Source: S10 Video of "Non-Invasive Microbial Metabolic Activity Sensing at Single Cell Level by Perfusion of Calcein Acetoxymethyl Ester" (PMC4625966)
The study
The authors grow wild-type Corynebacterium glutamicum (ATCC 13032) as single-layer colonies in 1 µm high microfluidic chambers at 30 °C, perfuse them with a dye precursor (CAM), and film them while nutrients are removed and returned or antibiotics are added.

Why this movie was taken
It belongs to the nutrient limitation experiments. The printed label is CGXII + 4 % GLC, the full minimal medium with glucose. The caption covers both growth without iron chelator and re-supply after iron limitation; label and clock fit re-supply after an iron-free period (about 3.7 to 15.2 h), but this is inferred. Single panel: phase contrast (grey) with calcein fluorescence (blue). Cell esterases convert CAM to fluorescent calcein, which cells can also release, so blue reflects the balance of both. Imaging interval stated as 8 min; printed clock 15.6 to 22.4 h. Scale bar 5 µm.

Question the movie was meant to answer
How do the size, shape, division and blue signal of individual cells behave over time in this medium?

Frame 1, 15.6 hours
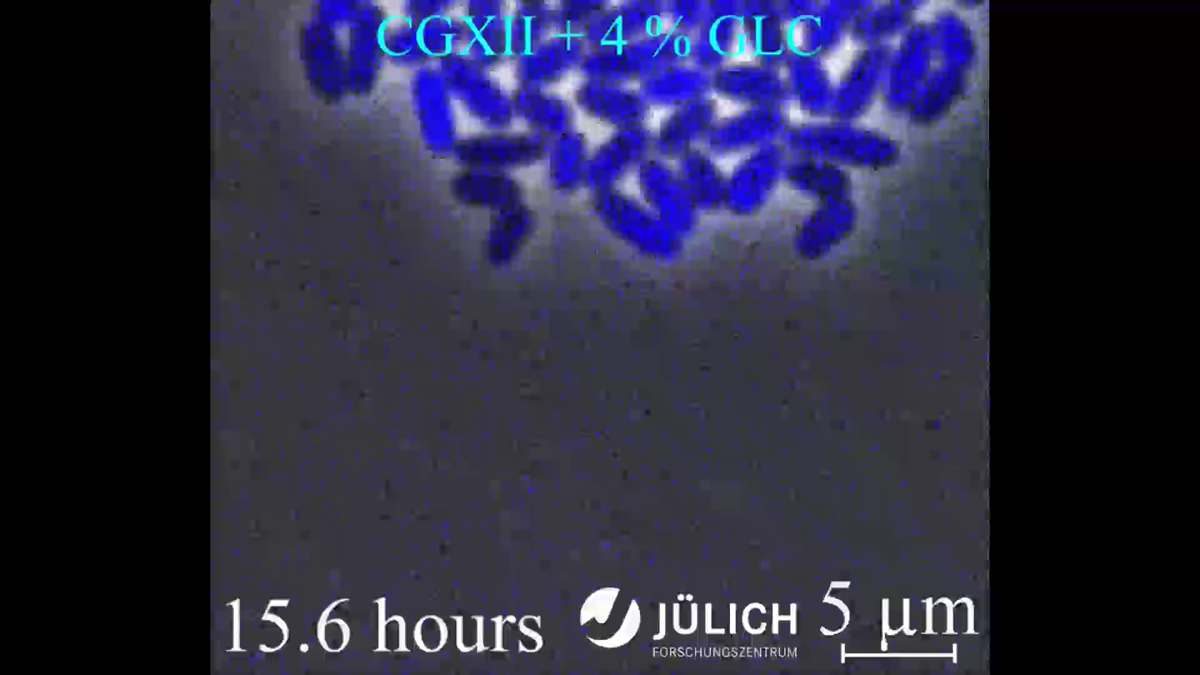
Corynebacterium glutamicum is a non-motile rod that builds new wall at its poles beneath a mycolic-acid outer layer. In this species, daughters typically snap apart at division but stay hinged, giving V-shaped pairs (PMC4999543). The uncharged ester CAM enters the cell, esterases cleave it, and the charged calcein is held inside until it is exported, leaks out or is diluted by growth. The signal therefore reports conversion minus loss, not growth rate; calcein can also be quenched by iron, a possible complication here. The wider recording of this same colony shows iron-free medium from about 3.7 to 15.2 h, by the end of which its area would have needed more than 10 h to double. The experiment therefore asks whether cells that lacked this cofactor for respiratory and DNA-synthesis enzymes resume elongation and division, and whether their calcein falls as they do.

At 15.6 h the colony is a single layer of short, stout rods, mostly about 2.5–4 µm long, still leaving gaps between them and open chamber beyond its edge. Angled pairs at the margin fit past snapping divisions, though one frame cannot date them. Essentially all the cells hold calcein, so they have had esterase activity and a retaining envelope, but unevenly: a dim pair sits at the edge near much brighter neighbours. Because these share the same medium, the difference probably lies in each cell's conversion or export. Whether growth has restarted cannot yet be judged.

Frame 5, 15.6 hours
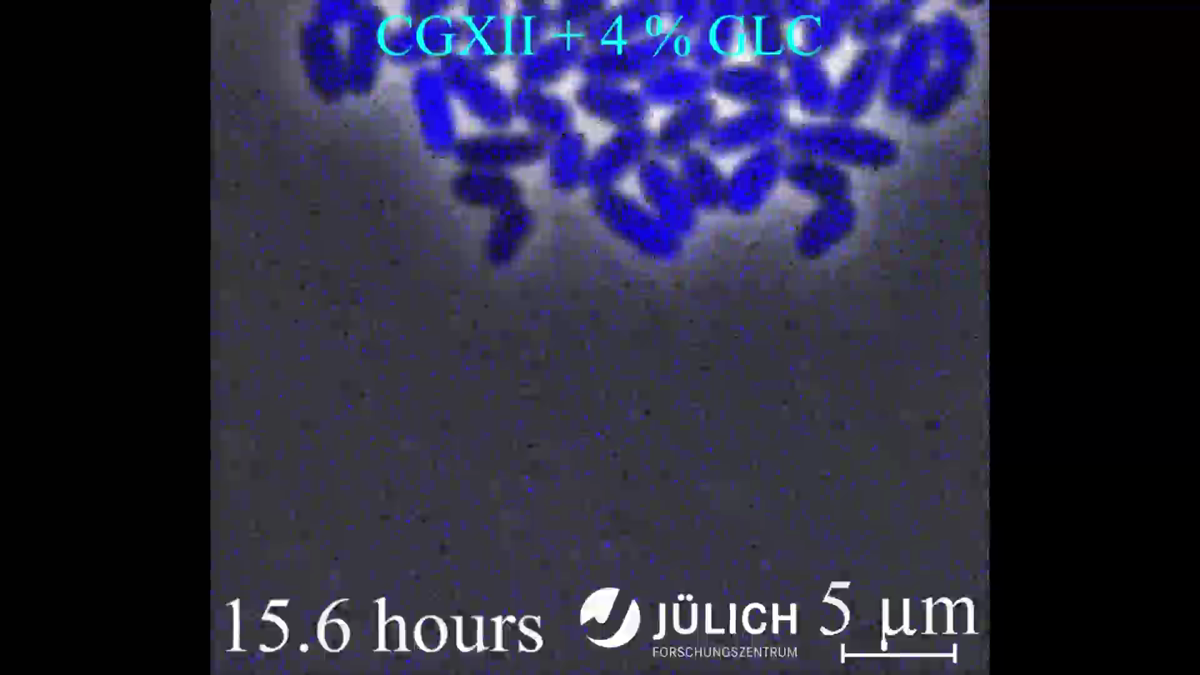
The colony has not visibly changed: every rod keeps its length, position and calcein level, including the dim pair beside its brighter neighbours, and no cell divides. The printed clock still reads 15.6 h, and these may be repeats of a single exposure, so the stillness says nothing about whether the cells are lagging or already growing. For the same reason, the steady cell-to-cell differences in calcein do not yet show that each cell holds its own balance of conversion and loss over time. Even in cells growing at full rate, which in rich glucose medium double in somewhat over an hour in other work, so little elapsed time would add too little new polar wall to see here.

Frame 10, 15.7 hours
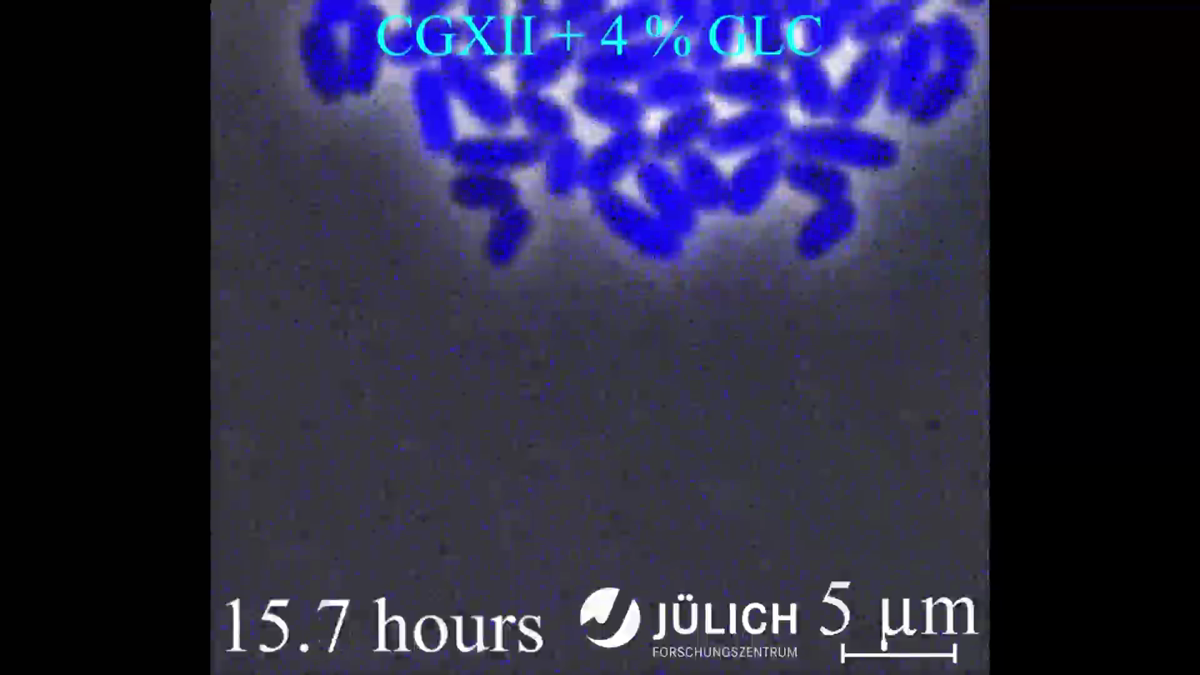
The cells now hold more fluorescent calcein, so over about 8 minutes conversion of CAM has outpaced export, leakage and dilution. The rise runs through the whole colony: interior rods brighten, some close to the top of the display range, and so does the dim pair at the margin, though its upper cell remains among the dimmest. That the dim cells also gain suggests they still have active esterase and a retaining envelope, and differ from their neighbours in degree.

The rise is unlikely to be a change in illumination. In the wider recording the empty chamber keeps its brightness, and a second iron-starved colony jumps in the same step. A similar or larger jump followed the earlier switch into iron-free medium at about 3.7 h, so the rise marks a change of medium rather than iron itself. Fresh CAM arriving with the new supply is a likely cause. If iron is back, its quenching is not dominating, and the expected fall in calcein has not begun.

No cell divides or clearly elongates. Even at full growth rate, 8 minutes would add only about 0.2–0.3 µm, so lag and growth remain indistinguishable.

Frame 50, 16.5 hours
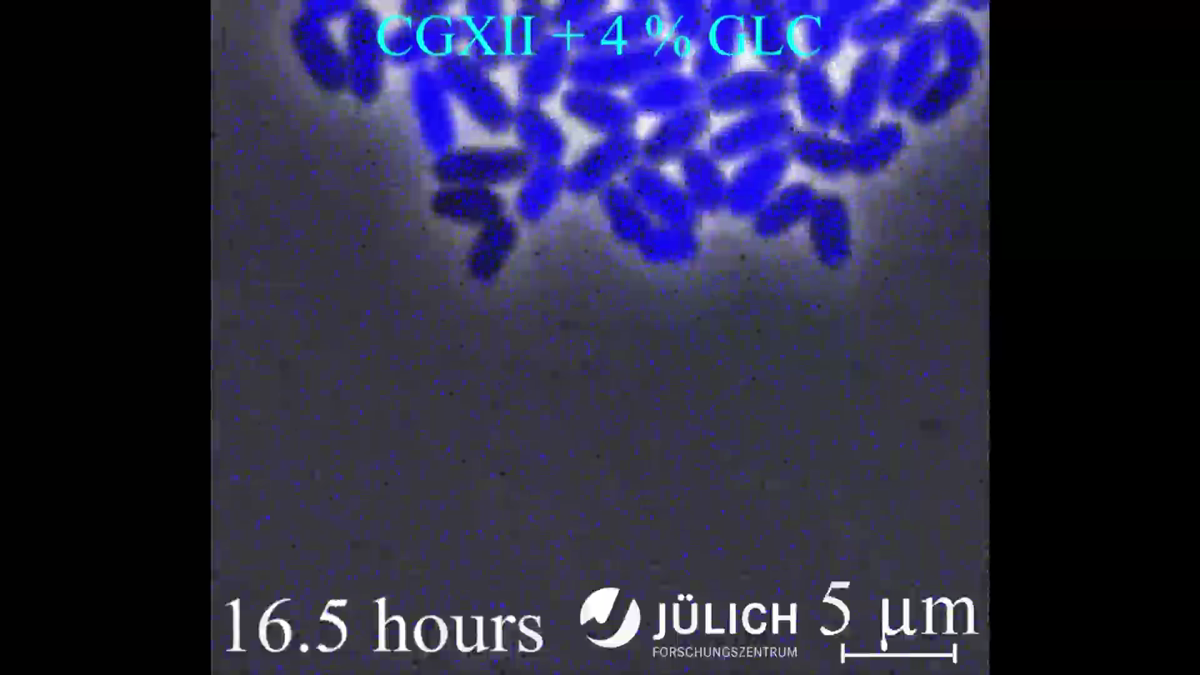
The colony is dividing. The long, roughly 5 µm rod near one flank of the margin snaps into an angled pair between about 16.2 and 16.4 h, and the adjacent edge pair swings round at the same time, probably pushed by it. By 16.5 h a similarly long rod in the central margin cluster has also become two bent daughters. These divisions support V-snapping here. The cells were already long, so this may complete cycles begun earlier, and it does not prove full recovery.

Calcein now falls gradually but unevenly. The dim pair and the rod beside it darken most, giving up nearly all their gain, and the flank cells also fade, while many interior cells stay bright. The colony as a whole still keeps about two thirds of its rise, so the rise was brief only in some edge cells. The dim pair barely lengthens, so growth dilution cannot explain much of its loss. Export, reduced CAM conversion or iron quenching are likelier. Bleaching is unlikely, because the starved cells held or slowly gained calcein for hours under the same imaging. The central edge cluster stays bright as it divides, so exposure to medium alone does not set calcein, and high calcein does not block division.

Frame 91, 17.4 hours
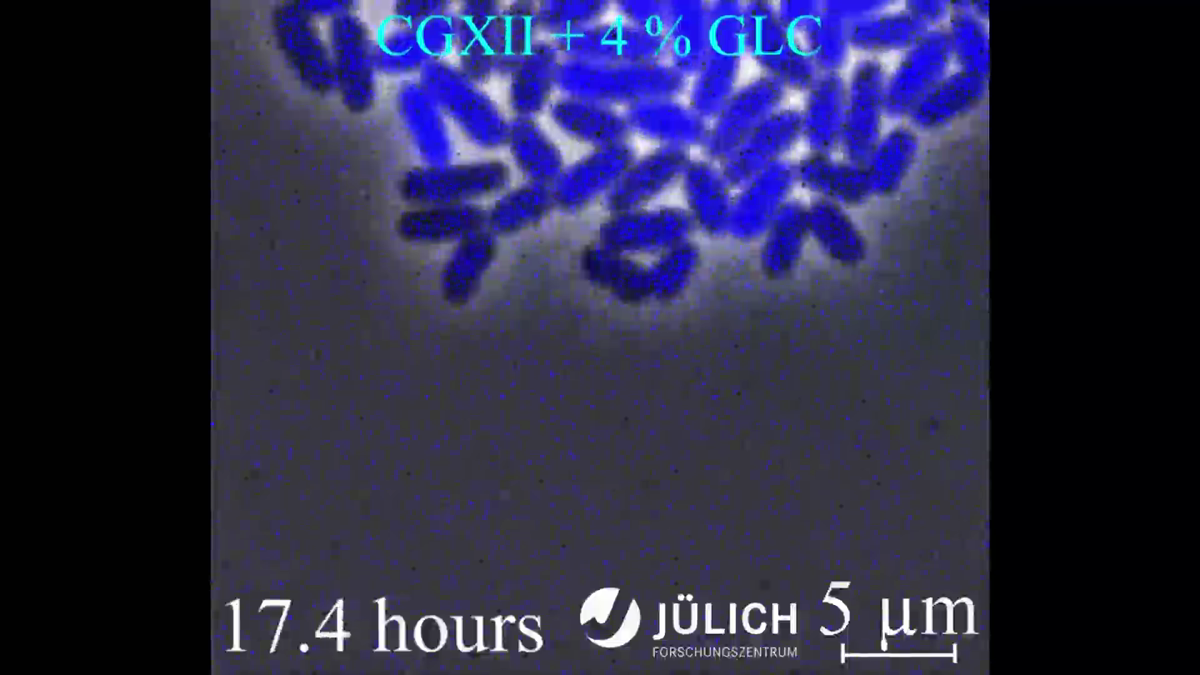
The cells are now elongating, good evidence that growth itself has resumed rather than only old division cycles finishing. The upper cell of the dim pair grows from about 3 to nearly 4 µm, the rod beside it from about 4 to 4.6 µm, and a bright, undivided interior rod also lengthens to over 5 µm. This growth probably pushes the margin 1 µm or more into open chamber and turns the central edge cells as a group. No new division is clear at this edge.

Calcein keeps falling in many cells. The two central daughters, bright when they divided, darken from about 16.9 h, and the cell inside them follows by 17.4 h. Dilution at roughly this growth rate would remove only about a quarter, so increased export or reduced conversion probably contributes. The dim pair no longer fades, perhaps because loss and conversion now balance, while one bright rod close by keeps its calcein. Cells therefore make this shift at different times, and bright and dim cells both grow.

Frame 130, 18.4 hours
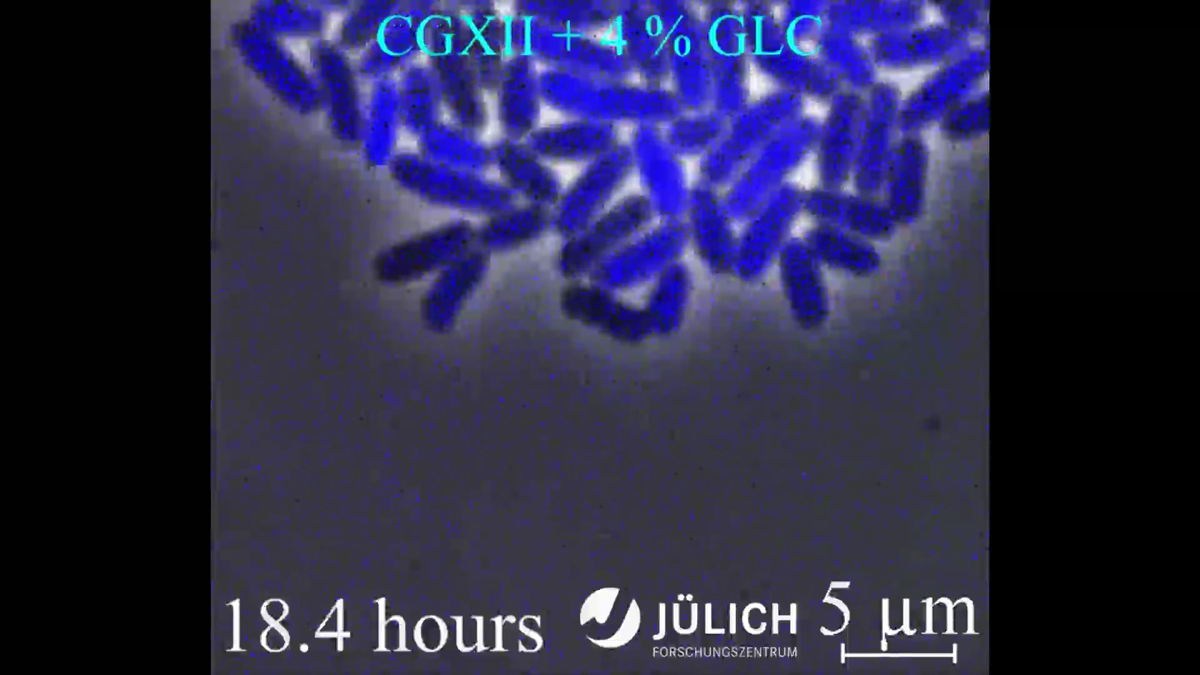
The colony keeps growing, and new divisions now follow. Most tracked edge rods lengthen by roughly a fifth to a quarter in an hour: the rod beside the dim pair goes from about 4.5 to 5.4 µm, and the pair's upper cell from 3.7 to 4.5 µm. That implies doubling in roughly 3 h, so recovery is probably partial, as full-rate growth is faster in other work. New wall carries the margin outward by another 1–2 µm. Just inside that rod, a bright cell appears to snap into two angled daughters at about 18.1 h, and the dark outer central daughter kinks by 18.4 h, probably dividing too.

Calcein loss spreads cell by cell. One bright cell on the far flank darkens within about 20 minutes, too fast for dilution, which favours export, although halted conversion with leakage remains possible. The two central sisters have also diverged, the outer now much darker, so shared ancestry does not fix calcein. The dim pair grows without fading further, supporting the balance proposed earlier.

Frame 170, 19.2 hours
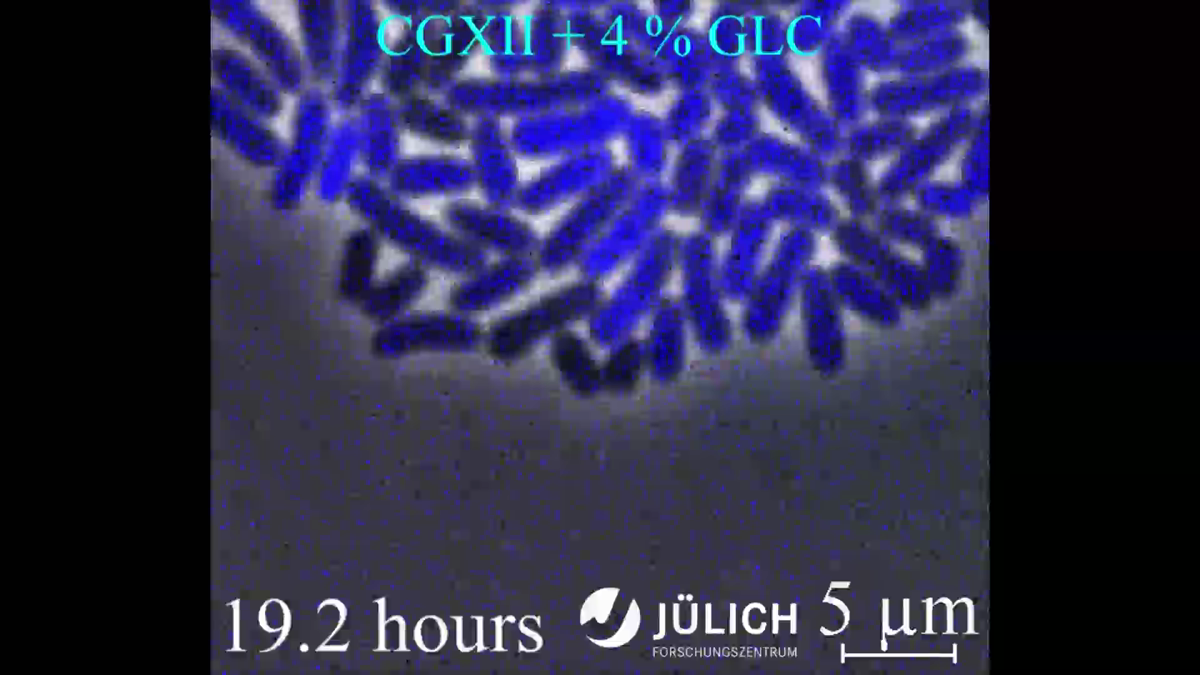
Division has become widespread along the growing edge, so recovering cells are now completing whole growth-and-division cycles. The upper cell of the dim pair, tracked from about 3 to 4.5 µm, snaps into an angled pair between 18.6 and 18.8 h. The dark outer central daughter, kinked earlier, is clearly two cells by about 18.9 h, and at least one far-flank rod snaps near 19.0 h. The rod beside the former dim pair extends to about 6.5 µm without visibly splitting, still near the earlier 3 h doubling pace. New wall and snapping together probably push the margin out by roughly another 2 µm.

Calcein loss continues cell by cell and reaches some interior cells. One rod behind the central edge darkens mostly by 18.8 h, too fast for dilution, again favouring export or reduced conversion. The balance proposed for the dim pair did not last in its upper cell, which darkens further before dividing, while its sister keeps more. Splitting alone should leave calcein concentration unchanged. A few long interior rods remain bright.

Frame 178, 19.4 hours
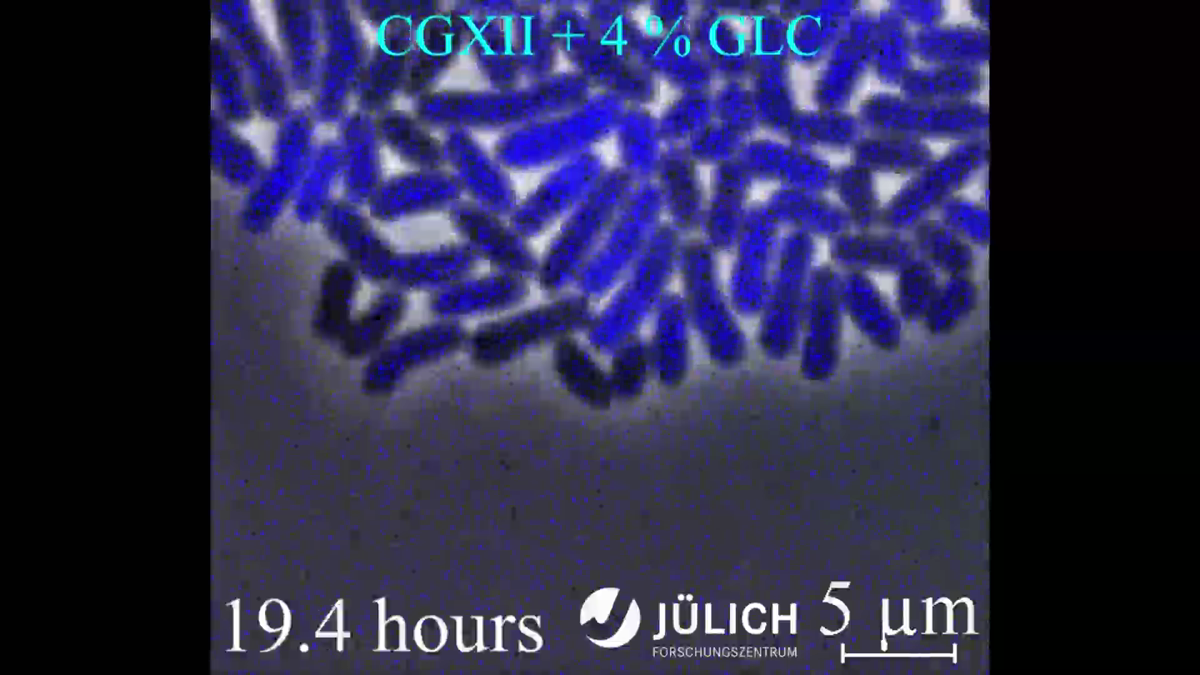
Division now reaches the long rod just inside the former dim pair, probably the one followed earlier to about 6.5 µm. It is nearly 7 µm and still straight at 19.3 h, but by 19.4 h it has snapped into two hinged daughters of roughly 3.5–4 µm, opening a gap on the colony side. In other work on this species, daughters part within about 10 milliseconds once the septum is built, as the outer wall breaks unevenly and leaves a hinge (PMC4999543). The snap and continued elongation probably push the angled daughters of the dim pair outward by about 1 µm. Their undivided neighbour swings outward too and curves slightly, though it shows no clear split.

Both new daughters keep the moderate calcein of their mother, supporting the idea that splitting itself does not empty cells. A bright rod nearby on the same flank dims only slightly without dividing, about as much as one bright interior rod, so this step adds little on how cells lose calcein.

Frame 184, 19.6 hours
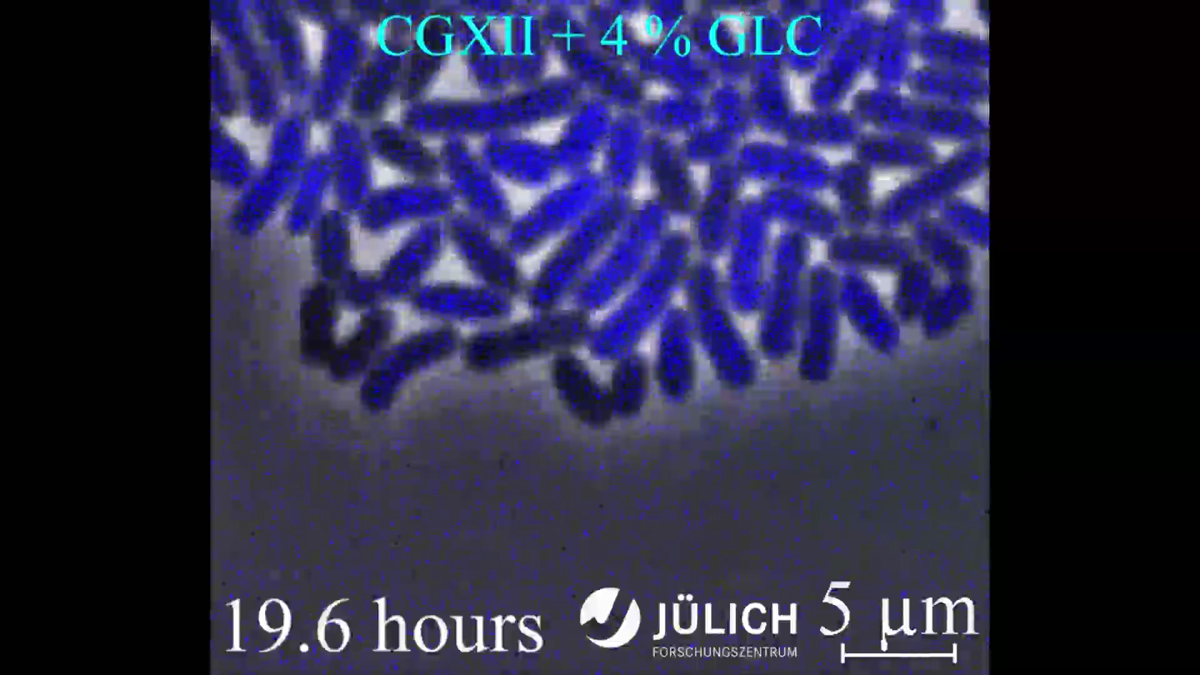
Division now reaches one of the interior rods that had kept the most calcein. Within a single imaging step of about 8 minutes, this straight rod of roughly 5.5 µm snaps into two angled daughters of about 3 µm each, so high calcein still does not block division. Both daughters look dimmer than their mother, the one nearer the flank by about a fifth. One adjacent bright rod dims a little too and another holds its level, so part of the drop could come from focus or tilt as the daughters swing. The long flank rod split without such a loss, and one step cannot show that calcein leaves at division.

That flank rod's daughters now fold from an obtuse to a sharp V, still joined at the outward-facing hinge. Snapping is thus not the end of their movement: residual stress in the torn wall, growth and contact with neighbours could all close the angle. The folding pair probably pushes the dark outer pair almost 1 µm farther outward.

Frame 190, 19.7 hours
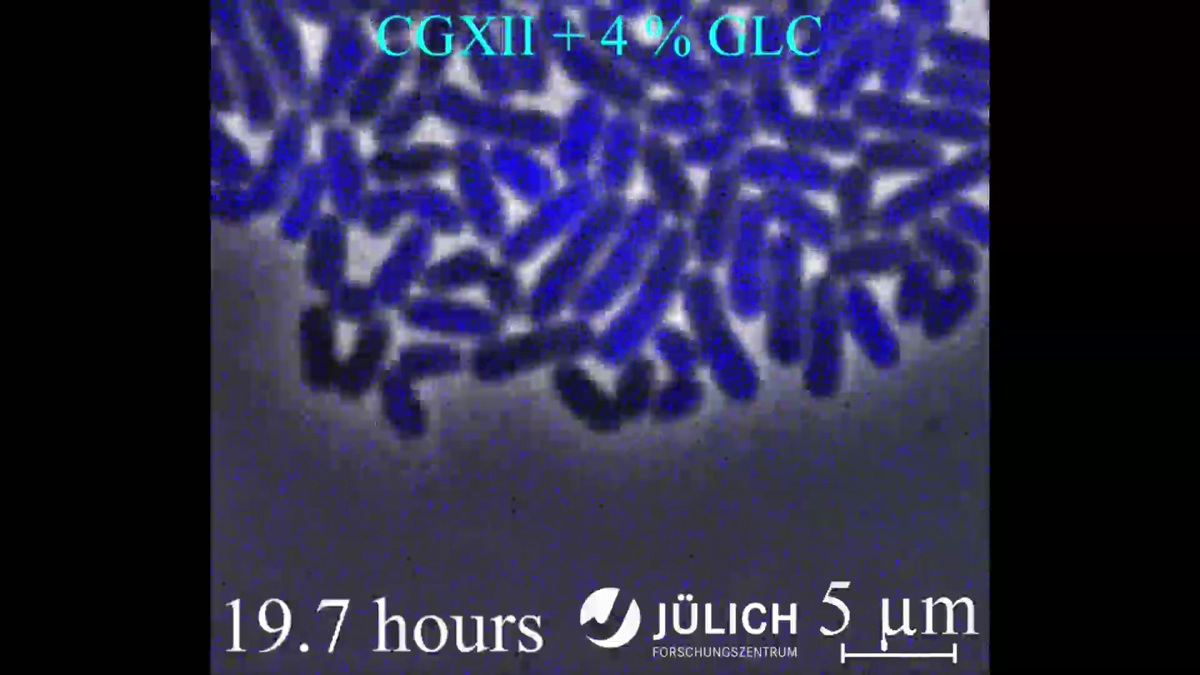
The colony now divides at several places at once. Within one imaging step, at least four rods bend sharply into hinged daughters. These include the curved, undivided edge rod beside the dark flank pair, about 5 µm long, a short rod about 4 µm long at the central margin, and two rods just inside the flank. A long interior body of nearly 8 µm also appears to break, unequally, though it could have been two cells already lying end to end.

Roughly 85 cells are in view, and in the wider recording the colony's area now doubles in about 2.1 h, faster than the 3 h suggested by the edge rods. About four divisions per 8 minutes are then expected, so this step needs neither synchrony nor neighbours tripping one another's septa. The pace is close to the roughly 2.2 h this colony showed before it lost iron, so growth has largely recovered. The combined growth and snapping probably drive the dark flank pair almost 1 µm farther outward.

Both edge divisions leave daughters with roughly their mothers' calcein. The interior daughter that looked dimmer after its snap is bright again, so that drop was probably optical. Splitting therefore does not itself empty cells.

